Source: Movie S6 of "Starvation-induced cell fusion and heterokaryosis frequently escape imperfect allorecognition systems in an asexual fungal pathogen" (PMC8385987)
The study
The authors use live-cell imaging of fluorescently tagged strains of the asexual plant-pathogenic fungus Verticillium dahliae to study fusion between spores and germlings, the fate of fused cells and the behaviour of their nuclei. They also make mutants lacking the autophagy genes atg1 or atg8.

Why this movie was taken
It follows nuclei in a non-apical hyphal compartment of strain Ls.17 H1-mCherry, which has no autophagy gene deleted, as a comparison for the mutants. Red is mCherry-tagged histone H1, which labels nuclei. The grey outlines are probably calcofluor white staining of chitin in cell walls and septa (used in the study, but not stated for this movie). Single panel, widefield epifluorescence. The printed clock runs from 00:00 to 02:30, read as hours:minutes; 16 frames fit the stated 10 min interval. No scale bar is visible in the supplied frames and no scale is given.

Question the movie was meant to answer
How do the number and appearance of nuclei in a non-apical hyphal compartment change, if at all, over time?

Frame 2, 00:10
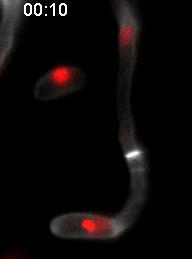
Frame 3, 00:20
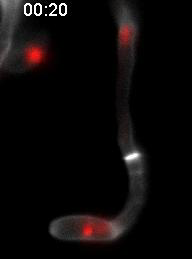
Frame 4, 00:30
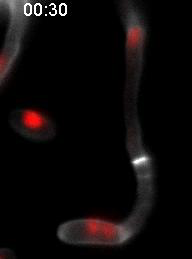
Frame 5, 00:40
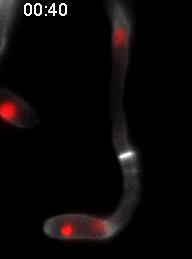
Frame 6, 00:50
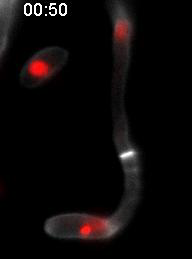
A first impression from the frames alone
One of two nuclei in a shared cytoplasm is dismantled while its neighbour survives. Frames: from 00:10, and most clearly at 00:40 and 01:10-01:20, the compartment holds a compact H1-mCherry body and a diffuse nucleus at the tube base. By 01:30 only the tube-base nucleus remains discrete, beside a dispersed pool that lasts to 02:30. The lost body carried roughly a whole nucleus's label. Established: autophagy can remove whole nuclei in Aspergillus oryzae, and V. dahliae compartments are normally uninucleate. Inference: the compartment marks one nucleus for removal and restores a single nucleus without adding a septum. The survivor stays at the germ-tube exit throughout, while the lost nucleus occupies the spore body, so position next to the large vacuole-like space may help decide which is lost. If the two are sisters from one division, age and genotype cannot explain the choice.

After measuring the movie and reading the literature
Fungal cell destroys its spare nucleus
In the one fungal cell filmed, one of two nuclei moves about as a compact body and then breaks up within one 10-minute frame, spreading its label through what looks like the spore's vacuole, while the other stays whole; the source paper already reports this loss.

What cannot be tested comes first: this movie has no autophagy, vacuole or nuclear-envelope marker, shows one cell, and does not resolve a division. The cause is therefore inferred from other movies and from the paper.

Verticillium dahliae normally keeps one nucleus per compartment. Here the compartment made of the spore body and the base of its germ tube holds two histone-labelled bodies, a compact bright one and a broader one at the tube neck. They are cleanly separate in 3 of 9 early frames and overlap in the rest. Between 01:20 and 01:30 the compact body disappears, a faint even red pool fills the spore, and one discrete nucleus remains at the neck in all 7 later frames.

The first reader's observation holds in this 1 of 1 event. Peak red drops from 224 to 95 in one interval. Total red falls only about 7% from the separated frames, though the spore part falls about 20% with a fixed boundary, so label is mostly, not exactly, kept. The far spore end was near zero before, except when the body lay beside it. The body carries about as much label as the nucleus across the septum, with some saturation. One frame, 01:10, puts the body on the wall outline, which fits a vacuole interior less well.

The best explanation is whole-nucleus autophagy. In S3 an Atg8 signal covers the resident nucleus at frame 12, and at frame 13 that nucleus is gone and faint red fills the green vacuole; total red there drops, however, so conservation is not repeated. In 2 of 2 mutant movies two nuclei persist, and the paper's counts show multinucleate hyphal compartments only in the mutants.

The idea that position picks the survivor is not supported. The survivor is at the neck in 2 of 2 losses, but in S3 the loser is also the resident nucleus, and in S6 the loser moves back and forth.

The source paper reports the finding directly and cites this movie for it. The same group had shown loss of one nucleus after fusion, and Aspergillus oryzae papers showed histone label dispersing through the vacuole and whole nuclei delivered there. What is left is a wait of about 70 minutes as a mobile body, in one cell, already hinted at by Fig. 6a. The finding is real, but it is the movie's stated result, so the score is low.

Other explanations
1. The body leaves focus and persists (about 3%). For: widefield, mobile body, some label drop. Against: an even pool appears in the same interval and no compact body returns in 7 of 7 frames.
2. Only a fragment is lost (about 10%). For: saturation and overlap make the amount approximate; two lobes at 00:10; Fig. S4 shows small Atg8-associated chromatin pieces. Against: label close to one neighbouring nucleus.
3. A loose conidium above the cell (about 2%). For: loose conidia drift by; body on the outline at 01:10. Against: no second outline, and the pool stays in this spore.
4. Nuclear breakdown without autophagy (about 10%). For: no marker here. Against: red fills a formerly dark space and not the germ tube; both mutant movies keep two nuclei.
5. Position decides which nucleus dies (untested; about 15% as a real rule). For: the survivor is at the germ-tube neck in 2 of 2 losses seen (S6, S3). Against: in S3 the loser is also the resident nucleus, as the paper reports for fused cells, so position and ancestry are confounded; in S6 the loser moves back and forth and overlaps the survivor in 6 of 9 frames.

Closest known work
Nearest: PMC8385987 (source, opened by passages): same movie, event and explanation. Left as new: only approximate label amounts and the body's motion, in one cell.
PMC8139932 (opened by passages): V. dahliae, same group; one of two nuclei degraded 10 min to 3 h after transfer, the other unaffected. Differs: after fusion.
PMC3004950 (opened by passages): A. oryzae; Atg8 ring around a nucleus disappears, then H2B-mDsRed disperses through the vacuole; an Aoatg15 mutant keeps shrunken undispersed nuclei. Same look; differs in being multinucleate basal cells.
PMC11335778 (opened, first 12,000 characters): A. oryzae; whole nuclei released into the vacuole lumen as autophagic bodies.
PMC3308974 (not opened, search abstract): M. oryzae spore nuclear degeneration by non-selective macroautophagy.
Fusarium oxysporum precedents (source refs 40 and 46) were searched for, not found and not read.

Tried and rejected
Bleaching (neighbour stable), focus loss (pool appears, most label kept), drift (registered) and slow leakage (far end near zero) were tested and rejected as full explanations. My first comparison used two different boundaries and made label look better conserved than it is; with one boundary the spore part falls about 20%. Label conservation in S3 came out against me (62k to 39k). Mitosis between frames 1 and 2 cannot be told. Loose spore nuclei (51-56k) were not used as a standard: partly saturated, cell-cycle stage unknown. Dimming of the basal delta-atg8 nucleus at frames 15-17 recovers at frame 18, so it is not loss.

